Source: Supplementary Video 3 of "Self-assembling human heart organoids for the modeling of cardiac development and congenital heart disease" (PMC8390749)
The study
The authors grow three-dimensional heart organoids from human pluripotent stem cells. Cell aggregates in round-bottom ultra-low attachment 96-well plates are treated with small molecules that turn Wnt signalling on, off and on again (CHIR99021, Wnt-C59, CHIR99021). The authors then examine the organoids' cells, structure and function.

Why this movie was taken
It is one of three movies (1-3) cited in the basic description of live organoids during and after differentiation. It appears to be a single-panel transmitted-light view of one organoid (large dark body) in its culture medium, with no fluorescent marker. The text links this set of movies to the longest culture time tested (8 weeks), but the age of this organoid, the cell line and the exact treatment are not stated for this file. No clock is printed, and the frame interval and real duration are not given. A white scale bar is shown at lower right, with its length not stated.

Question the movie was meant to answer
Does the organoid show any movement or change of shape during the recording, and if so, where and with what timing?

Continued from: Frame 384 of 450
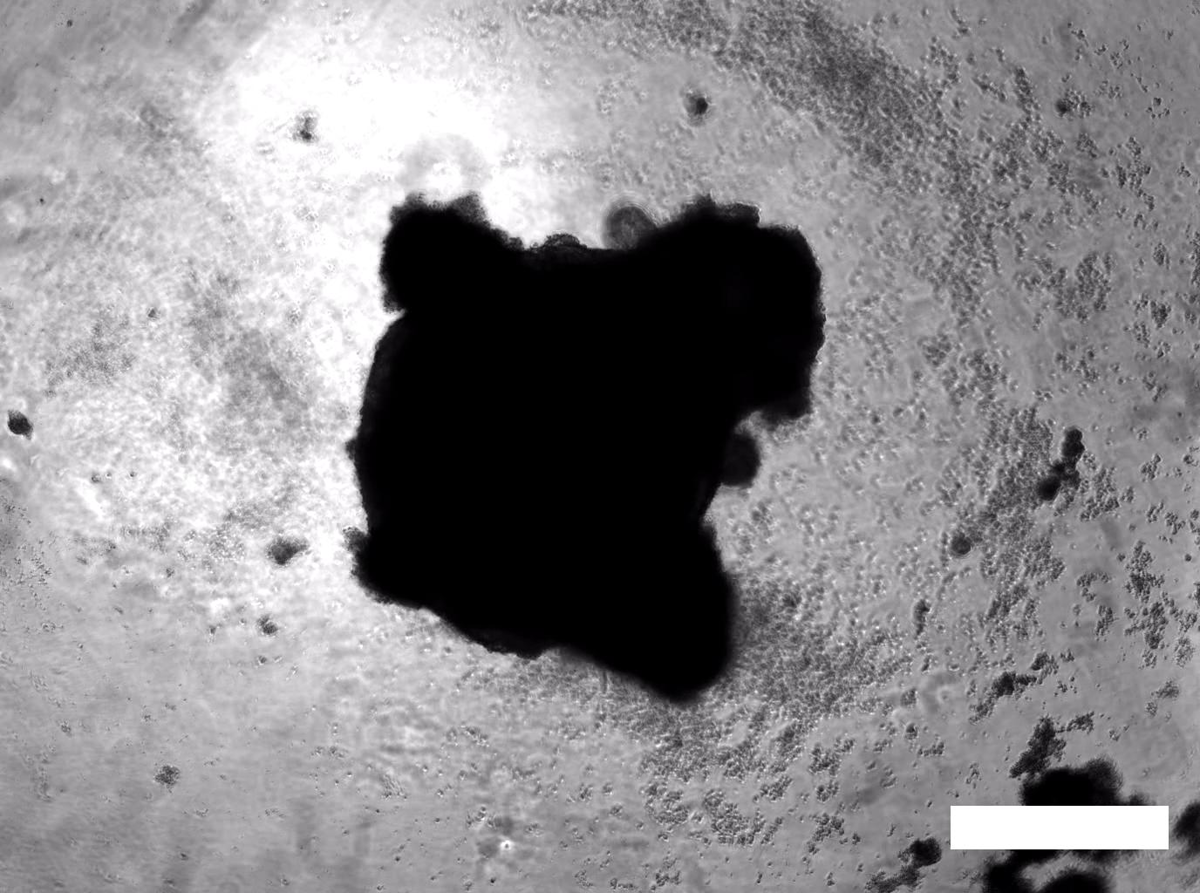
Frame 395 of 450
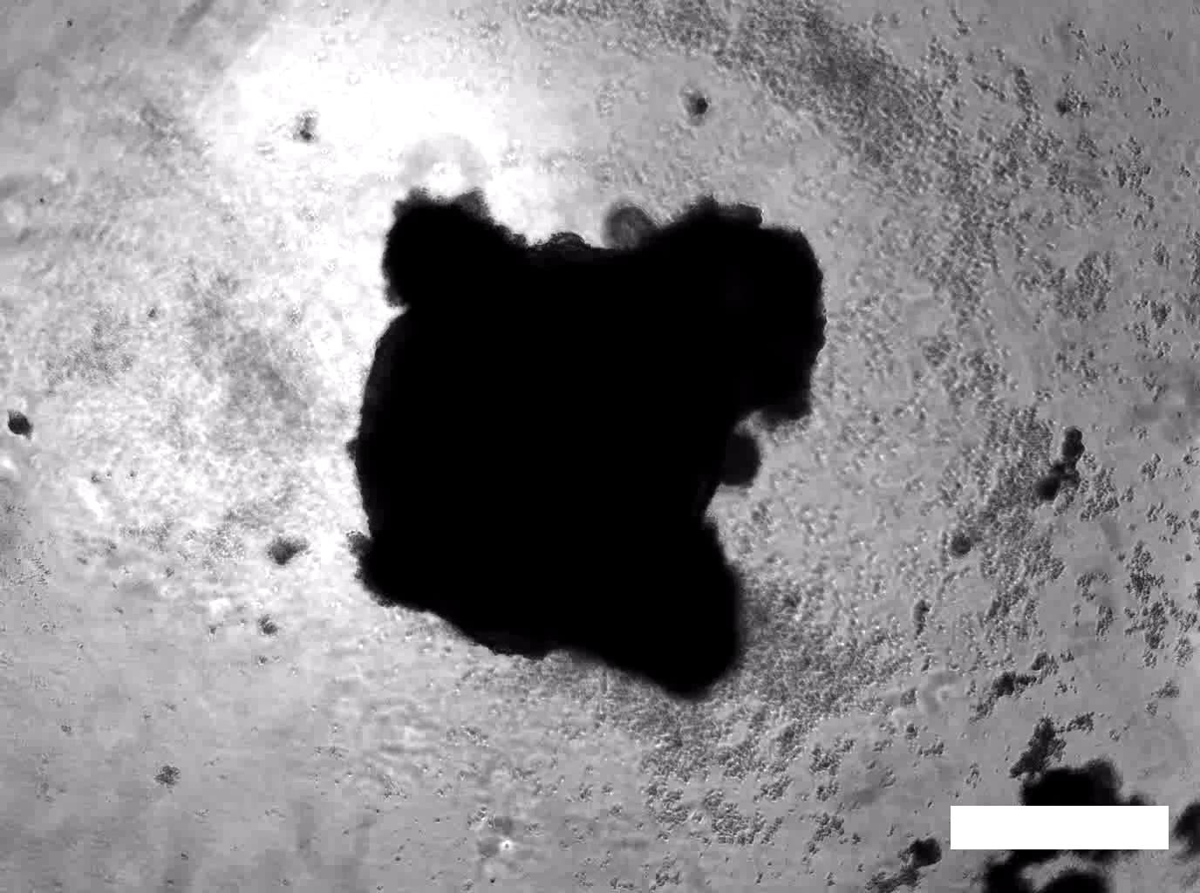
The organoid completes the beat at frame 384 and returns to rest, supplying the recoil missing there. By frame 385 both lobes are already past rest, and at frame 386 the upper-left lobe stands at its highest, farther above rest than it had dipped below, while the lower-right lobe lies outside its resting position by less than it had been drawn in. They ease back by about frame 391 and change little to frame 395. The notch bud and surrounding particles stay put.

The cardiomyocytes therefore relax as abruptly as after the beat at frame 368, only 16 frames earlier, and the tissue recovers its shape without visible residual shortening. Calcium clearance is probably fast enough for this pace. The two ends swing by different proportions, which fits regions of muscle that pull in different directions or slightly out of step more than a single spring released at one moment.

No further contraction is seen by frame 395. A steady 16-frame pacemaker would next fire near frame 400, so this quiet phase is consistent with that rhythm.

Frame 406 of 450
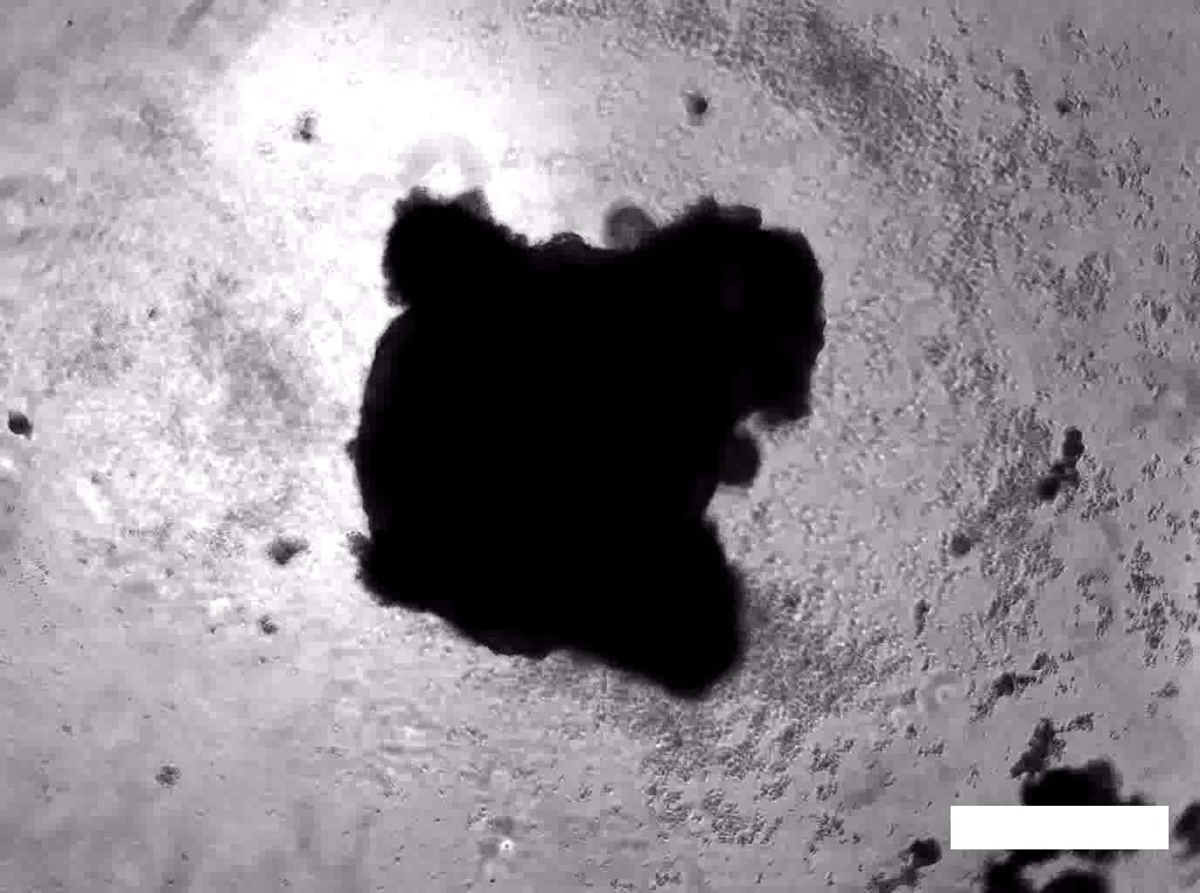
The organoid beats again, at the frame-400 time predicted from a 16-frame rhythm. It is still until frame 399. At frame 400 the lower-right lobe is strongly drawn in and the upper-left lobe dipped. By frame 401 the upper-left lobe is back near its resting level while the lower-right lobe is still partly drawn in. Both are past rest by frame 402 and at their extreme at frame 403, and by frame 406 they are nearly home. The notch bud and surrounding particles scarcely move.

With shortening at frames 368, 384 and 400, successive beats are about 16 frames apart, which supports a regular pacemaker, probably driving coupled cardiomyocytes. Frame 401 shows again that the lower-right lobe is released later than the upper-left one, by a fraction of a frame. Relaxation spreading through the tissue could do this, as could a thicker or more heavily loaded lower-right region. The lobes' return from the swing is complete or almost so within six frames of peak shortening, so the muscle has much of the cycle to rest.

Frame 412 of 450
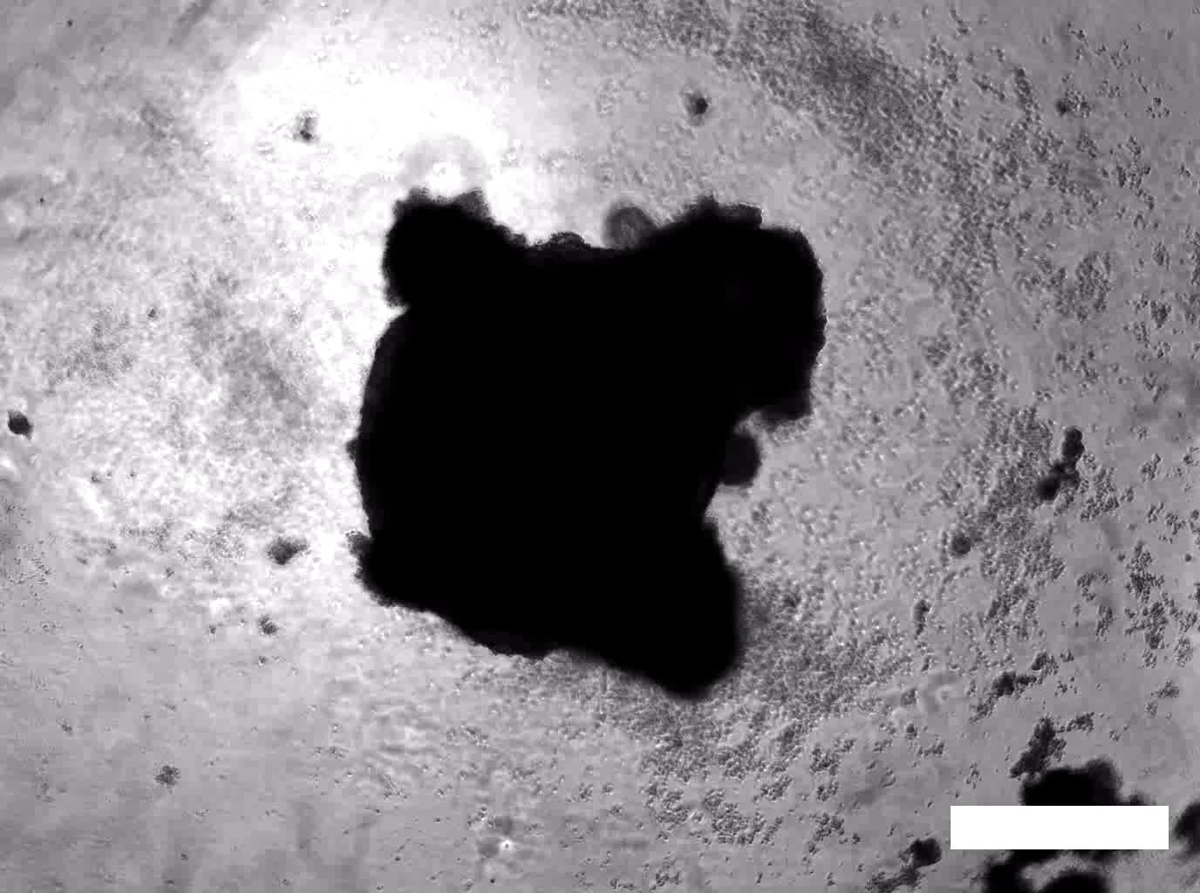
The organoid finishes settling and comes to mechanical rest, with no new contraction from frame 406 to 412. The last small displacement of both lobes disappears in the first two or three frames. The margin between the upper lobes, the notch bud and the flanks show no more than slight settling.

The muscle is quiet for most of this stretch, which fits a 16-frame cycle in which shortening is brief. The cardiomyocytes have probably lowered their calcium and regained excitability, while pacemaker-like cells drift toward threshold. If the rhythm holds, the next contraction should come near frames 416 to 417; an earlier beat would have counted against it, so this stillness is consistent with steady pacing but does not confirm it.

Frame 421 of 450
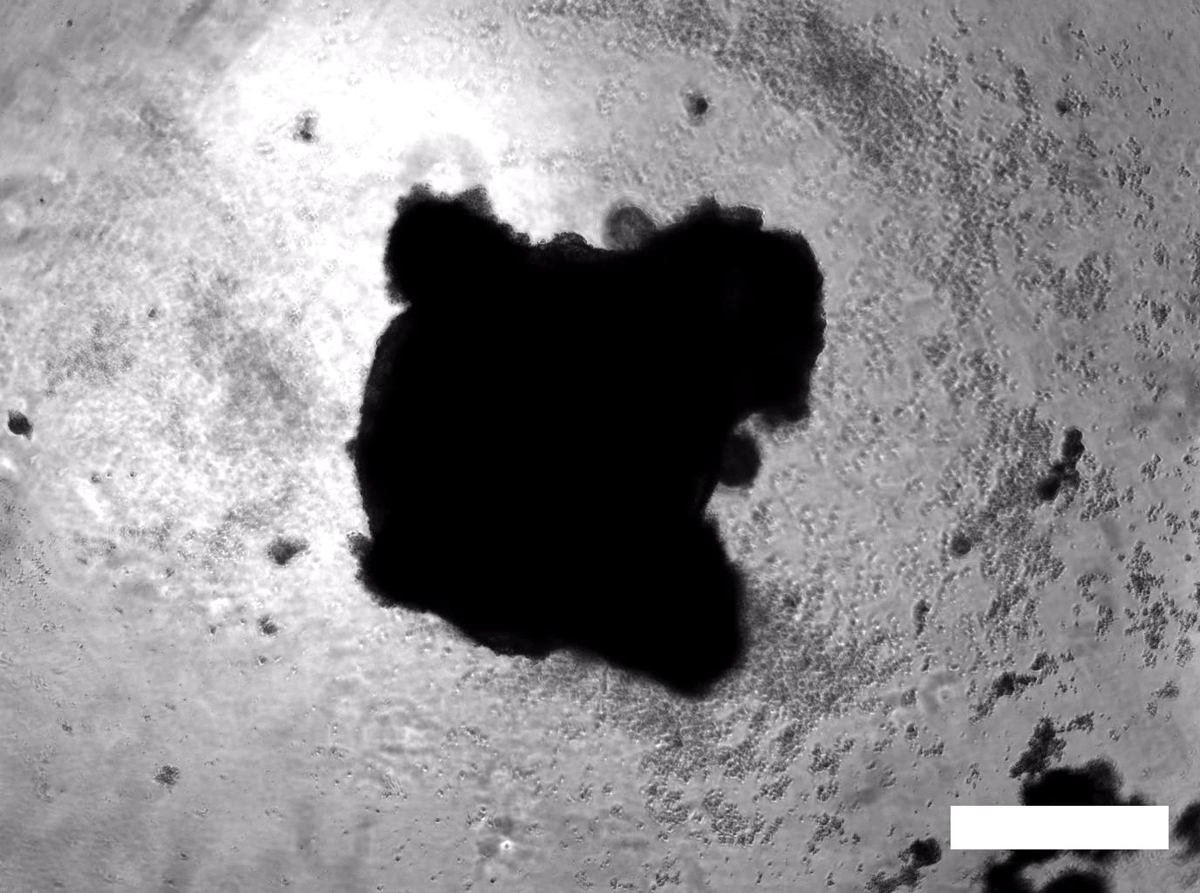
The organoid beats on schedule, with the contraction at frames 416 and 417. The tissue is at rest through frame 415. By frame 417 the lower-right lobe has drawn inward and the upper-left lobe has dipped and leaned outward. At frame 418 the upper-left lobe is already above rest while the lower-right lobe is just returning to it. By frames 419 and 420 both are at their farthest past rest, the upper-left lobe displaced more than it had dipped, and at frame 421 the return has begun. The notch bud and particles stay put.

Shortening at frames 368, 384, 400 and 417 gives intervals of 16, 16 and 17 frames. This strengthens the case for one regular pacemaker focus, probably driving coupled cardiomyocytes, although electrical spread remains unseen. The order repeats as well: upper-left released first, lower-right shortly after. A fixed order is what regional differences in muscle or in activation time would give, where random variation between beats would scramble it. The cardiomyocytes are probably clearing calcium as before.

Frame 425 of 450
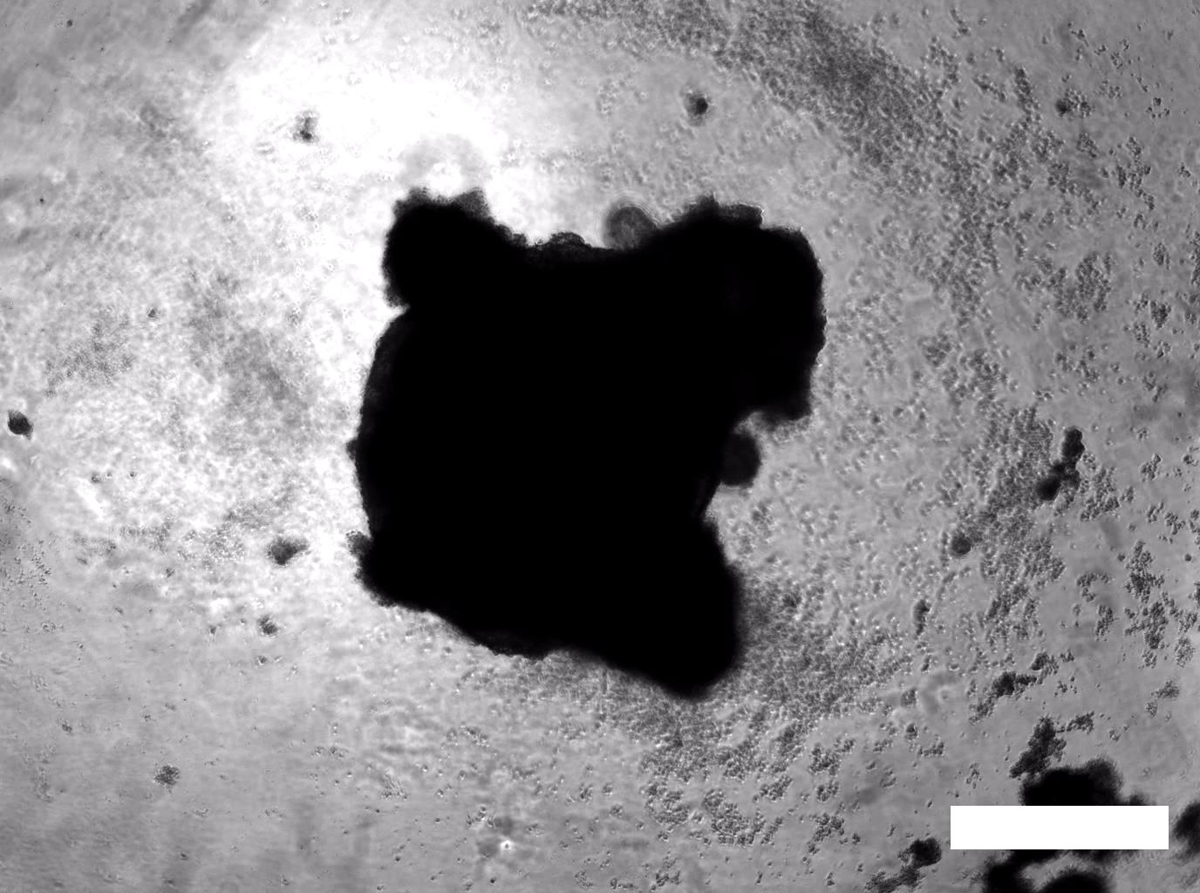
The organoid completes the return begun at frame 421, so its tissue comes back from past rest to its resting shape. Over these four frames the lower-right lobe eases inward while the upper-left lobe sinks and tilts back outward, fastest at first and then more slowly. The left flank, notch bud and surrounding particles hold nearly still.

The return takes about four to five frames, whereas the recoil after frame 417 crossed rest within about a frame. A slower process therefore seems to follow the main release. A muscle region that shortens later, holds the lobes past rest and then relaxes would account for both the large swing and its gradual end. Fluid redistributing within hidden chambers is another possibility. Matrix creep could slow the return but would not explain why the upper-left lobe went farther past rest than it had first dipped. The outline cannot separate these.

The drift runs in the same direction as a contraction but lacks its abruptness, so it is not a new beat. At 16–17 frames per cycle, the next should come near frame 433.

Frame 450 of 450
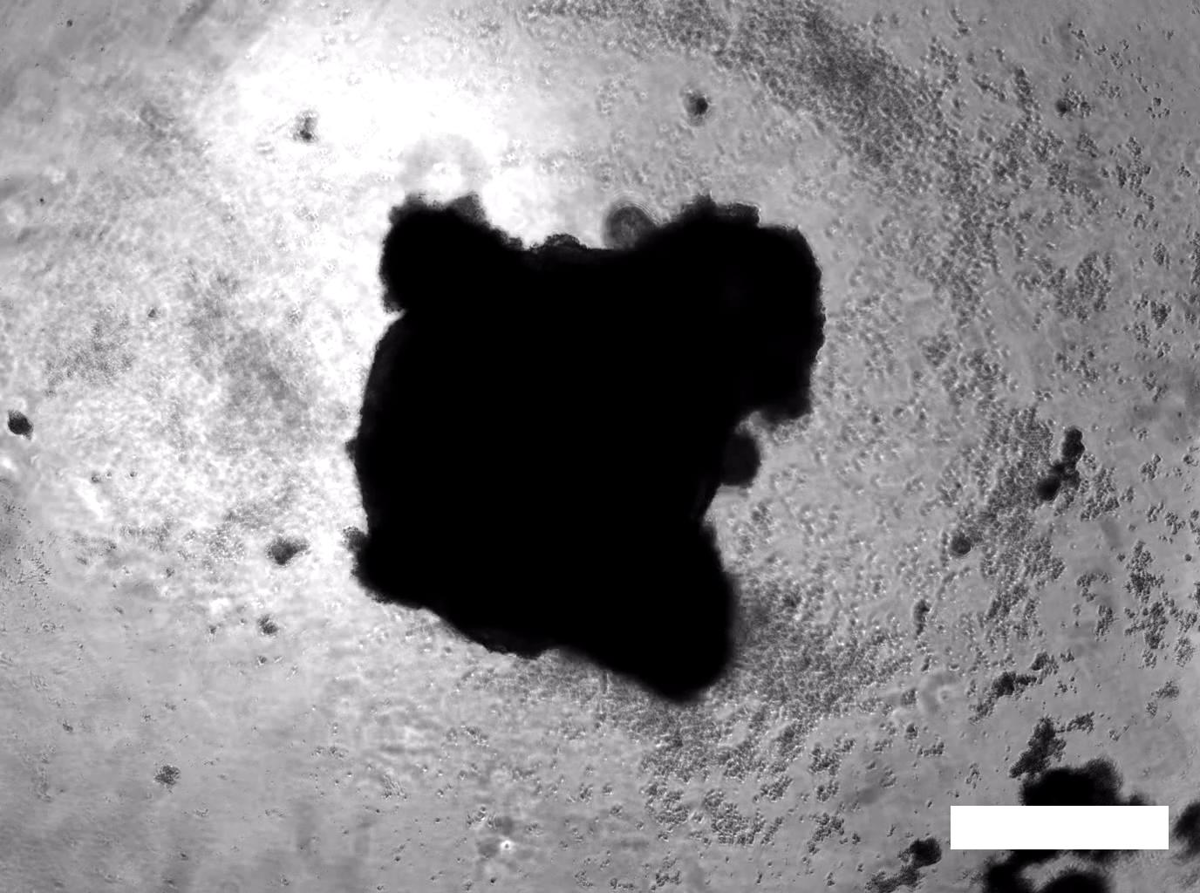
The organoid beats twice more, on the predicted schedule, and the movie ends with its muscle shortened. At frames 433 and 434 the lower-right lobe is drawn in and the upper-left lobe dips. By frame 436 both have swung past rest, the upper-left lobe by more than it had dipped, and by about frame 443 they are home and hold still to frame 449. At frame 450 both lobes are displaced again, with no recoil yet recorded. The notch bud and particles scarcely move.

The six beats since frame 368 are spaced 16 or 17 frames apart. Over the whole movie 28 contractions begin, about 16.3 frames apart on average, and none is clearly skipped. One regular pacemaker probably drove the cardiomyocytes throughout; the rate in seconds remains unknown.

The lobes are displaced as far in the last beats as in the first, and the resting outline covers the same area early and late, so the organoid shows durable contraction and relaxation without visible fatigue, growth or lasting shape change. Where the pacemaker sits, how excitation spreads and what drives the lobes past rest remain hidden inside the opaque tissue.

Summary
Cardiomyocytes in this human heart organoid contract spontaneously and rhythmically throughout the recording. Probably one pacemaker-like focus reaches threshold, excitation spreads through gap junctions, calcium release shortens sarcomeres, and calcium clearance lets the tissue recoil. The movie shows only the mechanical result. Each beat has two opposite parts. First, for about two frames, the lower-right lobe draws inward and the upper-left lobe dips and leans outward, the lower-left corner is pushed out, and the silhouette loses about 0.5% of its area. Then both lobes swing past rest the other way, with the extreme about three frames after peak shortening, and return more slowly.

There are 27 complete beats, most shortened from about frame 9 to frame 434, and a 28th contraction starts at frame 450. They recur every 16.3 frames on average, with no skipped beat. The lobes lie still for roughly half of each cycle. The resting outline and the size of the movement are the same early and late, so the organoid shows no measurable growth, lasting contracture or fatigue. Neither frame interval nor scale is known, so rate in seconds and shortening in micrometres remain unknown.

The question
Yes, the organoid moves: it beats, and the movie answers this clearly for presence, place and relative timing. Displacement is greatest at the lower-right and upper-left lobes, roughly 1% of the organoid's width, and smaller between the upper lobes, along the upper-right margin and at the lower-left corner. The middle of the left flank and the notch bud scarcely move. The surrounding particles do not move at all, so the view is not shifting; the organoid mostly deforms, with a small shift or rocking of the whole mass as well. Frames 188–191, 318–321 and 384–386 show shortening, release and the swing past rest. The answer is partial for mechanism: absolute rate, pacemaker location and conduction are not visible.

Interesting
1. The upper-left lobe swings farther past rest (about 1.3% of the organoid's width) than it first dips (about 0.9%), while the lower-right lobe does the reverse. I am sure of the movement but not of its cause. Passive recoil or matrix creep should not carry a lobe that far past rest in damped tissue, so a later-contracting muscle region is my first guess; rocking in the well or fluid shifting in hidden chambers are alternatives. At the margins sampled, two other organoids filmed in the same set show one inward movement per beat without such a swing, so it is probably a feature of this organoid's shape and muscle layout. High-speed calcium imaging with motion tracking would show whether a second region fires late; a myosin inhibitor such as mavacamten, which weakens contraction in engineered heart tissue, would remove motion artefacts from the calcium signal.

2. Opposite lobes start to move within the same frame or so, while the notch bud stays nearly still, but the lower-right lobe passes back through rest about half a frame after the upper-left one, in the same order from beat to beat. Muscle may be unevenly distributed, one region may pull both lobes through the core, or activation may be slightly staggered. The pattern is clear; its cause is uncertain. Whole-mount troponin staining and light-sheet calcium or voltage mapping of the same organoid would test this.

3. The rhythm is regular: intervals mostly stay within about half a frame of the mean, which suggests one dominant pacemaker. I am moderately confident, since about 16 frames per beat hides small variation. In a later heart organoid study, single-cell profiling found a cluster of conductance cells (PMC10716495), and stem-cell-derived pacemaker cardiomyocytes mainly express HCN4 and HCN1 (PMC8245366), so such cells are candidates here. Optical mapping and HCN4 staining would help locate the focus, and an HCN blocker such as ivabradine would test its ionic basis.

